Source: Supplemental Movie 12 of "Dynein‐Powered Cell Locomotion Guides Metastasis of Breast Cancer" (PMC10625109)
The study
The authors ask how actomyosin contractility and the microtubule motor dynein each contribute to the adhesion, shape and migration of human breast cancer cells. Cells are placed on flat gels printed with a collagen type-1 rhomboid grid (1 µm lanes, 15 µm pitch, two sets crossing at 22°) and treated with motor inhibitors.

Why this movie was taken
It shows MCF-7 cells, used as the non-metastatic line. Transmitted-light (phase contrast) time-lapse; no fluorescent marker is described, and the grid is not evident in the frames supplied. Left half: soft gel (8.6 kPa); right half: rigid gel (55 kPa). Top: DMSO control; bottom: blebbistatin (+Blebb, myosin II inhibitor). Each condition has a panel with the computed centroid track (yellow) and a zoom centred on the same cell. One frame is 1 min; no clock is printed. Stated scale bars are 20 µm (track panels) and, apparently, 50 µm (zooms); these may be swapped. The lower-left pair is black in the last frame; the reason is not stated.

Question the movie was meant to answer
How do MCF-7 cells move and change shape on soft and rigid grids, with and without blebbistatin?

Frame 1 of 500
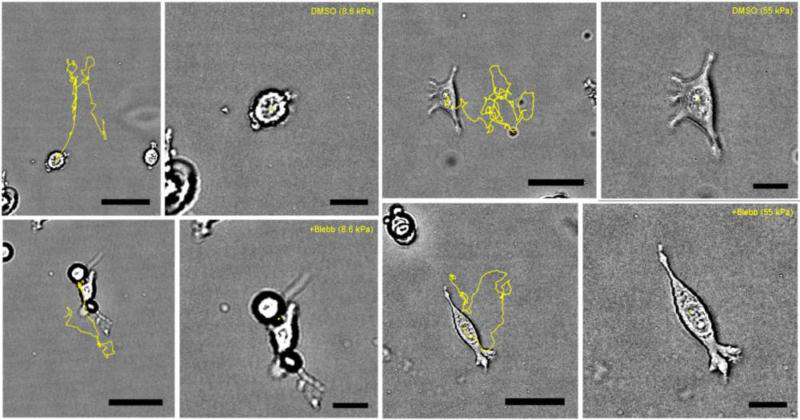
Each MCF-7 cell is a crawling machine that must grip narrow collagen lanes. Integrins bind the collagen and, through adhesion complexes, couple it to actin. Actin polymerisation pushes protrusions outward, while myosin II pulls on the filaments, tensing the cortex, loading adhesions and retracting the rear. A stiff gel resists that pull, which in many adherent cells strengthens adhesions and spreading; a soft gel yields. Blebbistatin blocks myosin II's force-generating cycle, so the experiment asks how much of shape and movement depends on contractility at each stiffness.

At the start, the soft-gel control is nearly round, with a bright phase edge and only small knobs at its margin, suggesting weak adhesion and a cortex pulling the cell into a ball. The rigid-gel control is flattened and many-armed, held between two opposed tips with several more arms on one flank, so it probably grips several lanes. With blebbistatin, the rigid-gel cell is a spindle with one thin tail and a branched opposite end, and the soft-gel cell is slender with thin branching extensions, consistent with low cortical tension. Two refractile round bodies touching it, perhaps rounded cells, blur its outline. The tracks are already drawn in full, so they show the path to come, and one cell per condition without a pre-drug view cannot establish a drug effect.

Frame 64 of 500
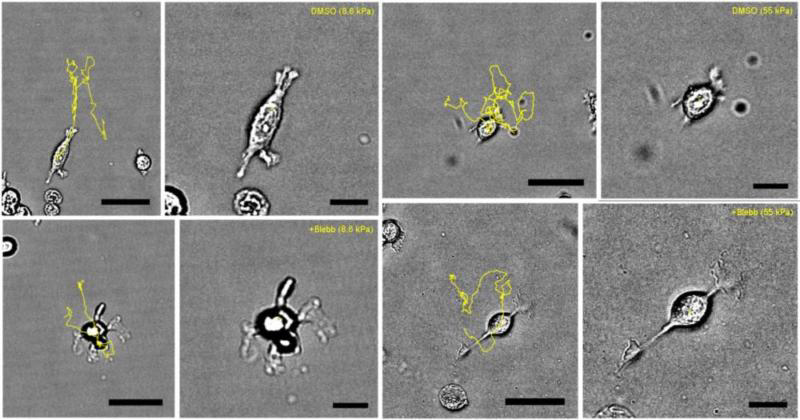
The cells cycle between gripping and letting go, so their starting shapes were passing states: I read too much stiffness into the round soft-gel and many-armed rigid-gel controls. The soft-gel control stretches into a spindle with a forked end, probably as actin-driven tips win adhesions at opposite poles, yet its body advances only about half a diameter. The rigid-gel control holds its arms for about 10 minutes, narrows to a fan-ended spindle, then collapses into a ball within one minute (frames 19–20). It elongates and compacts again as it relocates by about 45 µm, as expected if contraction repeatedly outpulls adhesion.

With blebbistatin, letting go is just as sudden: the rigid-gel cell's long tail vanishes between frames 16 and 17, and its body shifts about 9 µm toward the opposite fan within two minutes. It then sends two thin, fan-tipped processes along a new axis. Rapid release therefore does not need full myosin II activity; elastic recoil fits the speed, and microtubule motors or residual myosin could contribute. On soft gel, branching arms multiply, then the body and attached round bodies pull together within two minutes (62–64). The group has moved about 45 µm, as far as the rigid-gel control, though the attached bodies may affect this.

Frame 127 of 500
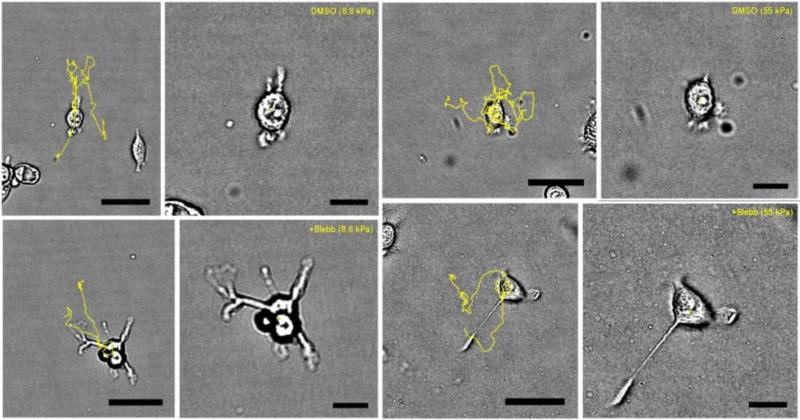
The control cells pull themselves back together quickly, while the blebbistatin-treated cells keep long anchored processes. The soft-gel control loses its spindle in about two minutes (frames 65–67), and its body jumps about 20 µm toward its formerly forked end. It advances again as it rounds near 105, then regrows short tips along the same axis. These jumps suggest the front held while the rear released. The rigid-gel control elongates by frame 85, compacts by 95 and briefly stretches again at 117, with little net travel. A neighbour on soft gel also alternates between spindle and round, so cycling is not peculiar to the tracked cell.

With blebbistatin on rigid gel, the body creeps about 30 µm toward its branching front, near 0.5 µm/min, while the tail tip stays nearly fixed, stretching the tail. The front branches shorten as the body reaches them, and by frame 127 the front is broad and the body triangular. Protrusion and body advance therefore continue, but rear retraction lags in this interval, as expected with weak myosin II pulling. On soft gel, arms lengthen and fork, some in parallel directions, probably following collagen lanes; the round bodies travel with the cell.

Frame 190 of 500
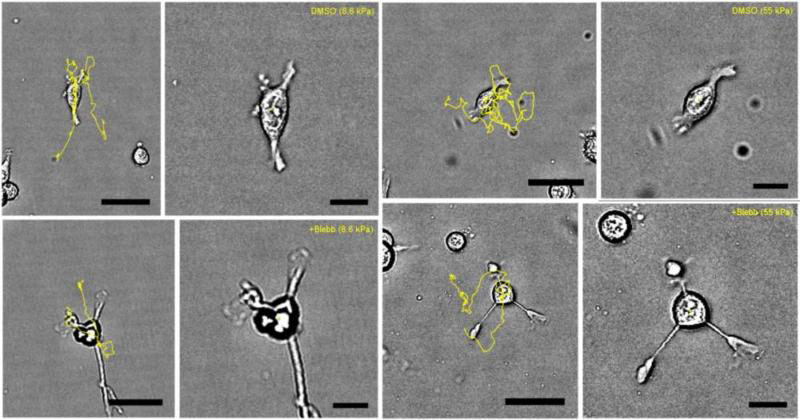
The controls repeat grip and release, while the blebbistatin-treated cells enter a slower tug-of-war between long arms. The soft-gel control advances about 15 µm as it rounds up by frame 148, then re-forms a spindle along nearly the same axis with less further advance. The rigid-gel control rounds at 159 and 179, stretching between; by 190 it spans a new axis, so release probably lets it grip elsewhere.

With blebbistatin on rigid gel, one arm spreads a thin, curved fan by 137, probably branched-actin protrusion. The fan then thickens and crumples into a refractile bead by 179 as its stalk shortens, suggesting lost adhesion. The old tail also shortens, its tip giving ground between about 161 and 171, and the body rounds up between three arms and largely stalls. Retraction thus persists under the drug, here gradually and without full release.

On soft gel, one arm grows very long by 159–169; the body then moves about 15 µm away from it toward the forked arm on its other side as that arm shortens, making the long arm a trailing tether. A third arm meanwhile lengthens, so the cell trades grips rather than withdrawing. Which motor or elastic force does this pulling cannot be read here.

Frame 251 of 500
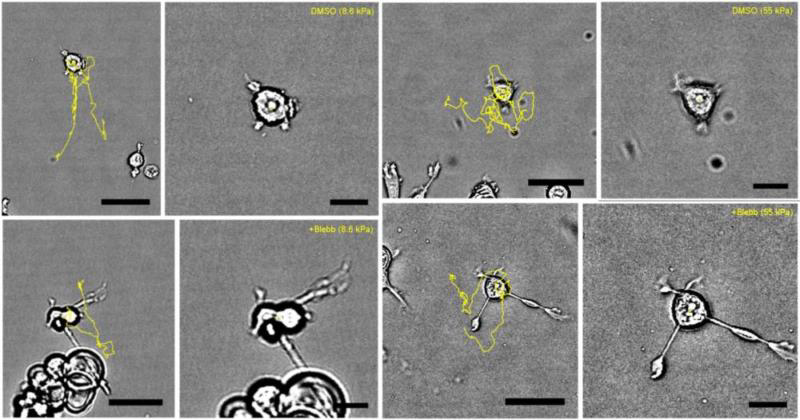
The controls continue their quick grip-and-release cycle, while the blebbistatin-treated cells remodel their arms without fully letting go. The soft-gel control holds its spindle until frame 198, then rounds within about two minutes and jumps about 15 µm forward; it re-elongates by 231 and advances again as it rounds by 241, ending with several short knobs about 30 µm farther along. The rigid-gel control compacts, stretches along a new axis at 221, then becomes three-pointed, a sign that it is trying several grips rather than committing to one direction.

With blebbistatin on rigid gel, the beaded tip reopens into a small fan by 200–210, so I was too quick to infer lost adhesion; it probably stayed attached or re-gripped. The opposite arm's fan narrows as that arm lengthens and gains a mid-shaft swelling, probably displaced cytoplasm. The body edges toward the shortening beaded arm.

On soft gel, the body travels nearly 30 µm, and the tether swings with it yet stays nearly straight, consistent with tension against a distant anchor. A cell cluster arrives abruptly at 250 and covers the tether's far part by 251, probably drifting in, so later movement may not be purely self-driven.

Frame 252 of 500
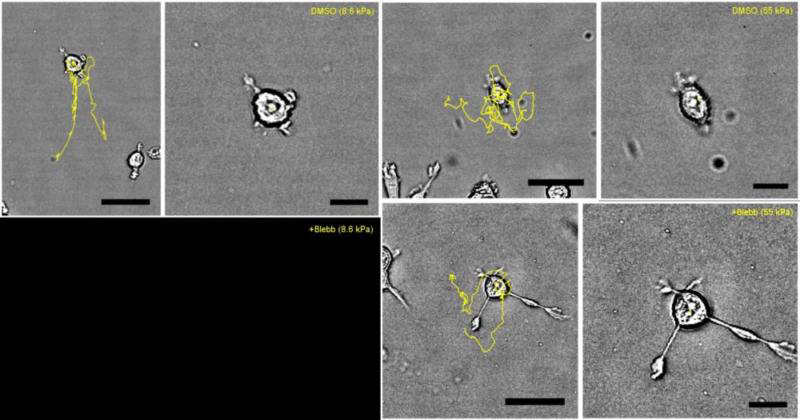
The rigid-gel control resolves its three-way grip into a two-ended one: within the stated minute the three-pointed body narrows to an oval, with short frilled tips at opposite ends. One side corner probably lost adhesion and recoiled under cortical tension, leaving the remaining two to set the axis. Its three-pointed state was therefore brief. The soft-gel control stays round and reshapes only its short knobs.

With blebbistatin on rigid gel, the body and all three arms hold their places, and only the tip bead slims slightly, in keeping with slower remodelling when myosin II is inhibited, though one minute cannot test that.

The soft-gel blebbistatin record stops here, with the cell last seen at an end of its drawn track. This says nothing about death or detachment; the arriving cluster may have ended tracking. Near the soft-gel control, a loose round cell shifts about one diameter, probably drifting rather than crawling.

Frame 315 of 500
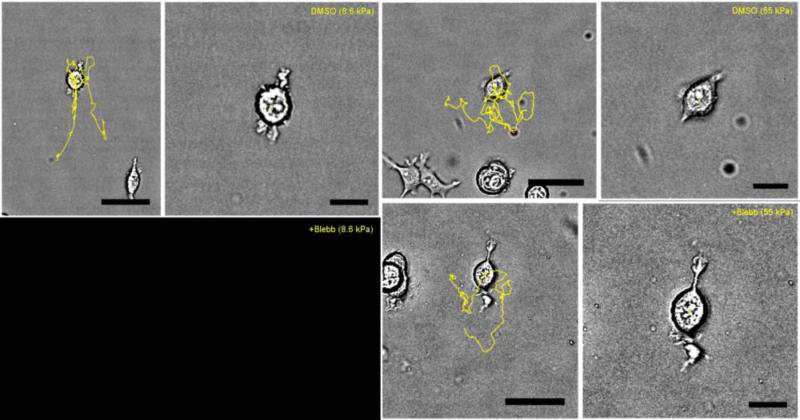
Myosin II inhibition has not stopped this cell from letting go: the rigid-gel blebbistatin cell loses its longest arm abruptly. The arm, at least 50 µm long, is still straight and attached at frame 281. One minute later it has come free, thickened, swung to a new angle and shortened to about 40 µm. It then flops about, folds to a stub by 285 and is absorbed by about 294. Lost tip adhesion and elastic recoil fit the first minute. Drawing in the slack arm takes several minutes more and probably needs another pull, such as membrane tension, dynein or residual myosin. A loose round cell lay nearby until 272 but had gone before the release, so it is an unlikely cause. The opposite arm stretches until about 296, then shortens to a bead by 298 and later reopens irregularly, while a short process grows a thin, frilled arm. The body edges that way, then slides sideways away from the lost arm's flank, and becomes bipolar.

The soft-gel control extends a long arm by 273, loses it within a minute at 287 and backs about 20 µm away, rounding by 315, so extension does not fix direction. The rigid-gel control elongates, becomes four-pointed at 305 and compacts, with little net travel.

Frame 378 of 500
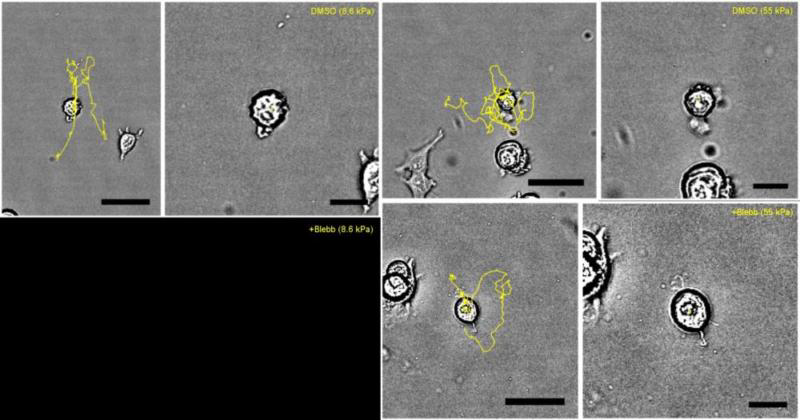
The soft-gel control moves when its trailing arm lets go, whereas the blebbistatin cell makes its longest move while still tethered, so advance and rear release can be separated. The soft-gel control stretches into a spindle by frame 336 and draws out a thin tail by 367. Between 374 and 375 the tail collapses, and by 376 the rounding body has moved about 10 µm the opposite way, probably because the rear detached while the front held.

With blebbistatin on rigid gel, the body does not keep moving toward its frilled arm. It absorbs the beaded arm by 325, spreads a fan on that side and travels about 35 µm toward it by 347, near 1 µm/min, stretching the frilled arm into a trailing tether. Its front can therefore carry the body without full myosin II activity. The body rounds by 347 with the tether still taut; the tether then collapses to a kinked stub between about 353 and 357 and is resorbed by 367, with almost no body movement. Elastic recoil again fits, and the front has probably stopped pulling by then. Rounding thus persists under the drug, by residual tension or perhaps weak adhesion.

The rigid-gel control rounds, elongates from 357 and rounds again, retracing its path.

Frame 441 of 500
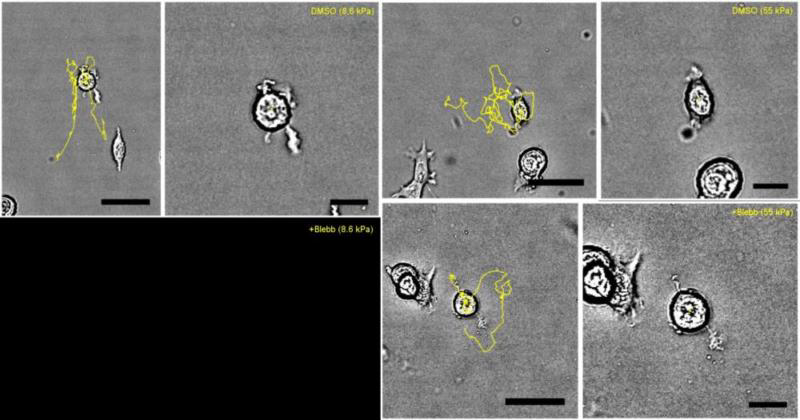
The blebbistatin cell on rigid gel loses its visible polarity and then rebuilds it: it withdraws its last stub by about frame 399, sits as a nearly smooth ball through 420, then regrows by 441 a short knobbed stalk and, opposite, a thin process ending in a frilled fan. While armless the ball shifts about 13 µm, then comes most of the way back, against a still background. This could be loose drift on weak adhesions or pulling by processes too thin to see. The fan is probably branched actin seeking new adhesions, so protrusion restarts under the drug. Regrowth without division argues against a completed mitosis. A neighbouring cluster meanwhile spreads a broad ruffled sheet, so rounding is not simply how this drug leaves every cell.

The soft-gel control regrows opposed tips and stretches into a spindle by 420. It lets go between 423 and 424, its body jumping about 10 µm in that minute, and rounds by 431 about one diameter along. That again fits a rear that releases while the front holds. It next shifts sideways and extends a thick trailing process. The rigid-gel control elongates, becomes cornered, rounds by 431 and narrows into an oval, repeating its cycle with modest net travel.

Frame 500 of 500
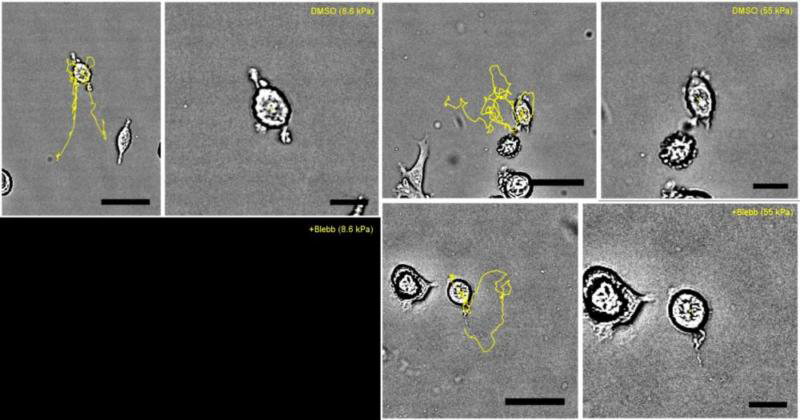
The controls keep converting grip and release into movement but gain no ground, while the blebbistatin cell on rigid gel creeps a short way without committing its arms to a new grip. Both controls cover about 45–50 µm of path and end within 10 µm of where they began. The soft-gel control moves about a diameter toward one tip by frame 461, re-elongates, then comes back by 490 as it rounds and ends oval between two knobs. The rigid-gel control makes a small loop, alternately compact and oval. Release thus permits displacement but does not set a lasting direction. A knobbly round cell beside it at 500 probably drifted in.

With blebbistatin, the cell loses its short stalk by 451 and its frilled fan condenses into a bead. A second thin process grows alongside, but by 500 one kinked process remains. The body, round throughout, shifts about half a diameter, slowly and mostly one way, so its net shift is no smaller than the controls'. Weak adhesion probably limits respreading, yet its neighbouring cluster reshapes its ruffled sheet into a pointed front, so the drug does not prevent spreading. With one cell per condition, the stiffness and drug effects remain suggestive.

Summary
MCF-7 cells move by extending actin-driven tips, gripping collagen and then releasing some grips. Both controls cycle between round and elongated, roughly every 40 minutes. The soft-gel control goes from round (frame 1) to a spindle (64), then shuttles along similar axes. It repeatedly collapses within one or two minutes (65–67, 198–200, 286–287, 374–376, 423–424), its body moving about 5–20 µm. The rigid-gel control starts many-armed, collapses at 19–20, and then repeatedly grips new axes. It finishes about 70 µm from its start, with much of that gained by 127.

With blebbistatin, the soft-gel cell grows long, forked arms until its record ends at 251. The rigid-gel cell loses its tail in one minute (16–17), advances ahead of a lagging new one (127) and is held between three arms at 252. It loses its longest arm at 281–282, travels about 35 µm while tethered (315–347), then shrinks to a nearly smooth ball (399–420). By 500 it has one kinked process.

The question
The movie answers this partly. Controls on both gels alternate rapidly between compact and elongated forms, and their paths double back. Blebbistatin cells keep thin, long, branched arms far longer (127, 190, 252), as do other breast carcinoma cells on collagen grids (PMC6244288). They still travel and can still release suddenly, so full myosin II activity is essential for neither. Taking the longer bar as 50 µm, median speeds over 10 minutes are 0.44 (soft control), 0.67 (soft, drug), 0.83 (rigid control) and 0.39 µm/min (rigid, drug), with no consistent drug effect. The soft-gel control keeps a narrower range of axes than the rigid one, but one cell on each cannot make this a stiffness effect. The rigid-gel drug-treated cell later rounds (378–500), and the soft-gel drug record is half-length, with attached round bodies throughout. One tracked cell per condition cannot separate treatment from individual variation.

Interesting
1. A long arm comes free within a minute despite blebbistatin (281–282), then takes several minutes to be drawn in. Elastic recoil explains the first step; membrane tension, dynein or residual myosin might do the second. I am sure of the two steps, unsure of the motor. In the study's companion movie, blebbistatin-treated MDA-MB-231 cells lose their arms when dynein is inhibited, so dynein may instead sustain the grip. Cutting arms by laser with dynein inhibited, while imaging adhesions, would test this.

2. The rigid-gel blebbistatin cell shifts from long-armed to round (252 to 378–500). Blebbistatin is inactivated by blue light and can precipitate (PMC4886532), so fading drug could restore cortical tension; or adhesion could fail. The change is clear, the cause is not. Myosin light-chain imaging, fresh or photostable drug and traction measurements could distinguish them.

3. The soft-gel control climbs one straight stretch, then shuttles along another about 25° away. It may be switching between crossing lanes, but the grid is unseen. The drawn track's remaining long limb lies beyond what the cell travels by frame 500, so it cannot be used as evidence here. My confidence is low to moderate. Labelling the collagen, or changing the crossing angle, would test it.

